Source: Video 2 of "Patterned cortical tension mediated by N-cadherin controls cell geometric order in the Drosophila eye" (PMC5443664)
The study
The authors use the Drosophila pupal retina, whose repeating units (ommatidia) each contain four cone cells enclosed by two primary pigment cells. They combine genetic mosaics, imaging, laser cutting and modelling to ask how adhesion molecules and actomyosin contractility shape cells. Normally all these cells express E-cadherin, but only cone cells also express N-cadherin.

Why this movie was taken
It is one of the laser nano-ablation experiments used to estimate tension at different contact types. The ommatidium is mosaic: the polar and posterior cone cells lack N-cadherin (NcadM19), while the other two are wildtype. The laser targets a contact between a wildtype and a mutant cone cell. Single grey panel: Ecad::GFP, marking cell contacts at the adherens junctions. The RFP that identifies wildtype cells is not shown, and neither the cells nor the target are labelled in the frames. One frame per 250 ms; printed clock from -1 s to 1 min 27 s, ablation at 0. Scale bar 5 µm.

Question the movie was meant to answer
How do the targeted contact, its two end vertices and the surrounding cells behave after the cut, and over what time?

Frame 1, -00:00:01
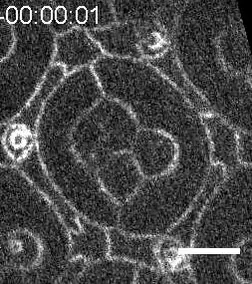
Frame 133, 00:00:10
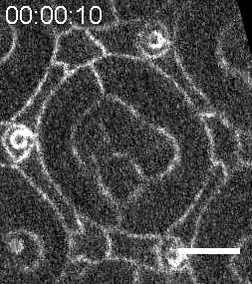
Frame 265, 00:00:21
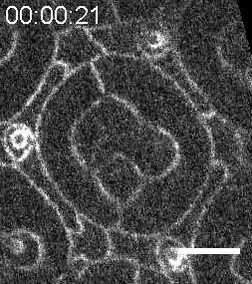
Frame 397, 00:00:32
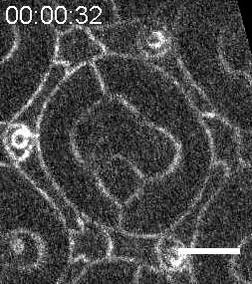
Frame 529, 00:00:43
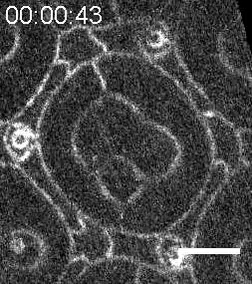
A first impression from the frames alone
The strongest and weakest E-cadherin contacts may be the two same-genotype contacts, of opposite genotype. Seen: E-cadherin is strong between the small and rounded cone cells and very weak between the two cells of the large compartment, before and after the cut. Inference: the upper large-compartment cell and the small cell meet the pigment-pigment contacts, so they are probably the polar-equatorial pair. The stated target is wildtype-mutant and the mutants are polar and posterior. That leaves two layouts: upper polar with rounded anterior, or upper equatorial with rounded posterior. In both, the strong and weak contacts are each same-genotype, one wildtype-wildtype and the other mutant-mutant. The contrast could then report how N-cadherin affects E-cadherin level, and the unlabelled genotypes become narrowed to two cases. Junction depth or tilt could also cause the contrast.

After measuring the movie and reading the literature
More E-cadherin where cells lack N-cadherin: already reported
In this one fly-eye unit the contact between the two cells lacking N-cadherin carries several times more E-cadherin than the contact between the two normal cells, a difference the source paper already measured in many contacts.

What could not be tested comes first: one live plane of one ommatidium cannot separate E-cadherin amount from junction depth, and I read the RFP panel by eye. 'Weakest' also failed as worded.

The four cone cells of this mosaic ommatidium carry unequal E-cadherin on their mutual contacts. The contact between the small end cell and the rounded cell is the brightest of the five: about 74 grey levels above background at the start, 70 soon after the cut and 59 at the end. The contact between the two cells of the large compartment is a thin line with a few puncta, at 13 to 19 levels. It exceeds all 150 random paths through dark regions in each of four time windows. The contrast is there in the first two images, so the laser did not make it.

The correction concerns the mixed, wildtype-mutant contacts. Small-left is as dim as the supposed weakest contact (11 to 18), and around the cut it is barely above noise. Small-upper is bright (42 to 57). The strongest contact is a same-genotype one; the weakest place is a tie.

The reader's geometric reasoning narrowed the genotypes to two layouts, and the paper settles which. A supplementary figure shows this same ommatidium with the RFP that marks wildtype cells. Upper and left cells contain red; rounded and small cells are dark; the cross marks the upper-rounded contact. The bright contact therefore joins the two mutants and the faint one joins the two wildtype cells.

That N-cadherin status goes with E-cadherin level is supported, and already published in this paper. The text states it, two supplementary figures plot it, and a table gives 965, 2467 and 1654 for wildtype-wildtype, mutant-mutant and mixed contacts (n=38, 36, 26). Those came from genotyped fixed tissue with summed stacks, which answers the depth worry for the general order, not for this ommatidium. Why N-cadherin loss goes with more E-cadherin is untested here.

In the other mosaic movie, one ommatidium with four mutant cone cells keeps distinct internal lines at four of four times, and one unmarked ommatidium does not. This is by eye; my earlier box numbers included outer borders and are withdrawn. In wildtype, β-catenin is strong at all five cone-cone contacts measured.

An earlier modelling study of such mosaics treats N-cadherin redistribution. What remains, position dependence among mixed contacts, rests on two contacts. I score the finding low: real, ordinary and already reported.

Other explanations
1. Junction depth or tilt alone: about 0.05. For: one live plane; the two uncut mixed contacts differ about 3-5 fold; most contacts dip together at frames 661-897, probably focus. Against: the paper's summed stacks give the same order. Depth may still enlarge the ratio here (3.5-5.6 against 2.6); inferred.
2. Opposite layout (upper polar mutant, rounded anterior wildtype): about 0.02. Against: RFP panel and the same geometry with the two mutants starred in Fig 5-fig supp 3E.
3. Laser damage or bleaching: below 0.01. Against: the contrast is present in frames 1-3, when the target contact is still visible.
4. Weak line is noise or puncta only: below 0.01. Against: above all 150 null paths in each of the four windows tested.

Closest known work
PMC5443664 (source, opened): nearest. Same genotypes, contact types and ranking, from n=38, 36 and 26 contacts in fixed summed stacks. Differs: this movie is one live plane of one ommatidium, with a larger ratio and visible spread among mixed contacts. Nothing is left as new except that spread, which is not established.
PMC3140965 (opened, selected passages only): cone-cell N-cadherin mosaics; N-cadherin and β-catenin rise on the remaining wildtype contacts. The passages read give no comparable E-cadherin measurement.
PMC6451336 (not opened): N-cadherin junctions in fly photoreceptors; related topic only.

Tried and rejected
Rigid registration with fixed paths gave a false collapse of small|rounded (83 to 23), because cone cells move relative to the frame. Least-cost tracing jumped onto bright neighbours for the weak and target contacts (lengths 6.5-8.9 µm); those values are not used. One high control in a check was found to cross the outer border and replaced by 150 random paths per shape. Video 5 box percentiles withdrawn because the boxes include cone-pigment borders. The decline of small|rounded from 74 to 59 as it lengthened was not pursued: one contact, with focus change and bleaching not excluded.

